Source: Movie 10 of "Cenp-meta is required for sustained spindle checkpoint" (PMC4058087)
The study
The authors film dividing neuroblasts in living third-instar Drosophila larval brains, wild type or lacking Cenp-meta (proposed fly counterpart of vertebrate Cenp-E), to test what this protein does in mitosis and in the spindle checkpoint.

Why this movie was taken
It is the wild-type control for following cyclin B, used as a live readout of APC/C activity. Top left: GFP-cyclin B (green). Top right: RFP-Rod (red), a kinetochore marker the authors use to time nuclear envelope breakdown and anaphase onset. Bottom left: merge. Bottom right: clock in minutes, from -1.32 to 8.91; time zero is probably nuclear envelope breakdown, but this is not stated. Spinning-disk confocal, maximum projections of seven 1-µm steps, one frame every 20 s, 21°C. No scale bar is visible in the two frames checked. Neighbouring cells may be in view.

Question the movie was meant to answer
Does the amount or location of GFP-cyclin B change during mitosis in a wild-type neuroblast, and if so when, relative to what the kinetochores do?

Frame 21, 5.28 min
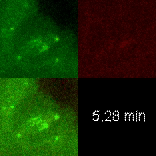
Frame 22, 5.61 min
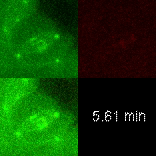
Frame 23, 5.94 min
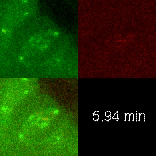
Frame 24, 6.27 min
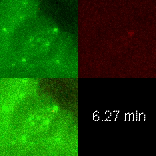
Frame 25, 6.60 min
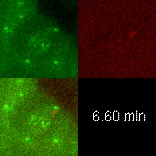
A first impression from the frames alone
Cyclin B fades in sequence: chromosome region, then cytoplasm, then poles. Seen: the central GFP-cyclin B cluster loosens and weakens from about 5.3-5.6 min while cytoplasm and poles hold their level relative to neighbours. Cytoplasmic loss appears by about 6.9 min, and the poles are nearly gone only at 7.92 min. Established: spindle and pole cyclin B is lost first in fly embryos, whereas the centrosomal pool is resistant in S2 cells. Inference: the central pool may be released on attachment or destroyed locally before general APC/C activity, and polar cyclin B may be less accessible. Thinning of the cluster in depth could imitate the first step.

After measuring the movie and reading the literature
Cyclin B leaves one cell's poles last
In the one normal fly neural stem cell filmed, cyclin B drains first from around the chromosomes and last from the two spindle poles just before the chromosomes part, whereas in the one mutant cell filmed the same way the poles empty before the chromosome region.

The test that matters most, each cyclin B pool summed through depth in many cells, cannot be run: there is one wild-type and one mutant cell, both as maximum projections. The order did not repeat in the mutant. All claims below are for single cells.

A neuroblast must destroy cyclin B to enter anaphase. The first reader saw it leave the chromosome region, then the cytoplasm, then the poles. The film is rescaled frame by frame, so I normalised to neighbouring cells.

In 1 of 1 wild-type cell the central cluster loses contrast before both poles, in all 120 runs of a robustness test that varied reference, region, size and noise. Median half-loss is 6.9 min for the centre, 7.6 for the right pole and 7.85 for the left. Poles reach noise by 8.25 min as kinetochores separate, while a neighbour's spot persists, which argues against bleaching.

The cytoplasm step is weaker. Cytoplasm beside the spindle lags the centre in 93-100% of runs, but precedes the right pole at the 80% level in only 38%. Another region declines from before 5 min. The authors' per-section whole-cell curve of this same cell falls from about 4 min. So cytoplasm does not hold until 6.9 min, and general loss is under way before the centre fades. That counts against local loss ahead of general APC/C activity. The first two frames of central fading are largely loosening of the cluster, since summed signal lags peak signal.

The cause is untested: release and destruction cannot be separated, and centrosomal protection is inference.

The paper states, citing earlier work, that spindle cyclin B goes first. Fig. 4A frame b shows the lingering polar dots without comment in the passages read. The nearest paper opened reports the centrosome pool as most resistant in S2 cells, lasting into anaphase. What is left is a neuroblast example that ends earlier. Buffin 2007 was not readable and may contain it.

In 1 of 1 cenp-meta cell the order is reversed: the upper pole is half lost at 13.2 min, the centre at 15.2-15.3, and both poles are at noise by about 13.9 while the central pool remains beside Rod-positive kinetochores. The lower pole could not be tracked reliably, depth is not excluded, and that cell had a much longer mitosis. It is a lead: kinetochore state may set which pool goes first. Summed stacks of several cells per genotype with a pole marker would test it.

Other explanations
1. Spread or rotation of the cluster in depth imitates central fading. For: peak contrast falls before summed excess (0.80 against 0.96 at 5.61). Against: summed excess then falls to 0.33 by 7.59 with poles still present; the authors state spindle cyclin B goes first. A projection sum is not a volume sum, so this is not excluded. Probably the main cause of the first two frames; 20% for the whole central step.
2. Centre and cytoplasm decline together. For: arc region, Fig. 4A. Against: flank regions lag the centre in 93-100% of variants. 30%.
3. Cytoplasm and right pole decline together. For: right pole is first in 62% of variants at the 80% level. Against: cytoplasm is first in 86% at 50%. Open.
4. Bleaching, rescaling or focus. Against: neighbour normalisation and a persisting neighbour spot. Under 5%; focus at each pole individually is not tested.
5. Late polar spots belong to neighbours. Against: they sit at the spindle ends, move outward with them and vanish with this cell's cyclin B. Under 5%.

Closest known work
Nearest opened: PMC6706241 (Afonso 2019): in S2 cells the centrosomal cyclin B1 pool is the most resistant, said to contrast with embryos. Same: poles last. Differs: cultured cells, and their pool lasts well into anaphase; here it is gone by anaphase onset. Left as new: the same tendency in one larval neuroblast, and a reversed order in one cenp-meta cell.
PMC4660220 (opened; Caous 2015): cyclin B-GFP in wild-type neuroblasts is intense at kinetochores and spindle and is quantified for the whole cell; no order of pools in the passages read; movies not seen.
PMC5007356 (opened): says degradation begins at centrosomes and spindles in fly embryos and human cells, opposite for the poles.
PMC4058087 (source, opened): spindle pool first.
PMC1171302, PMC2173543 and PMC2806589 were tried and not available. Buffin 2007 was not read and may already describe this.

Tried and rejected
Raw grey levels (per-frame rescaling). One cytoplasm region (result depends on choice; one fixed region in a check was contaminated by the cluster at 2-2.6 min). Lower-left neighbour as sole reference (its ratio to the upper-left one drifts 0.88 to 0.71; both used). Free pole tracking in the mutant jumped between spots; narrowed with a searched null, yet the lower pole still jumps among several spots, so its half-time (10.5 min) is not used. Local central loss before general APC/C activity: contradicted by Fig. 4A. Searches did not return Buffin 2007, Rahmani 2009, Raff 2002 or Huang and Raff 1999.

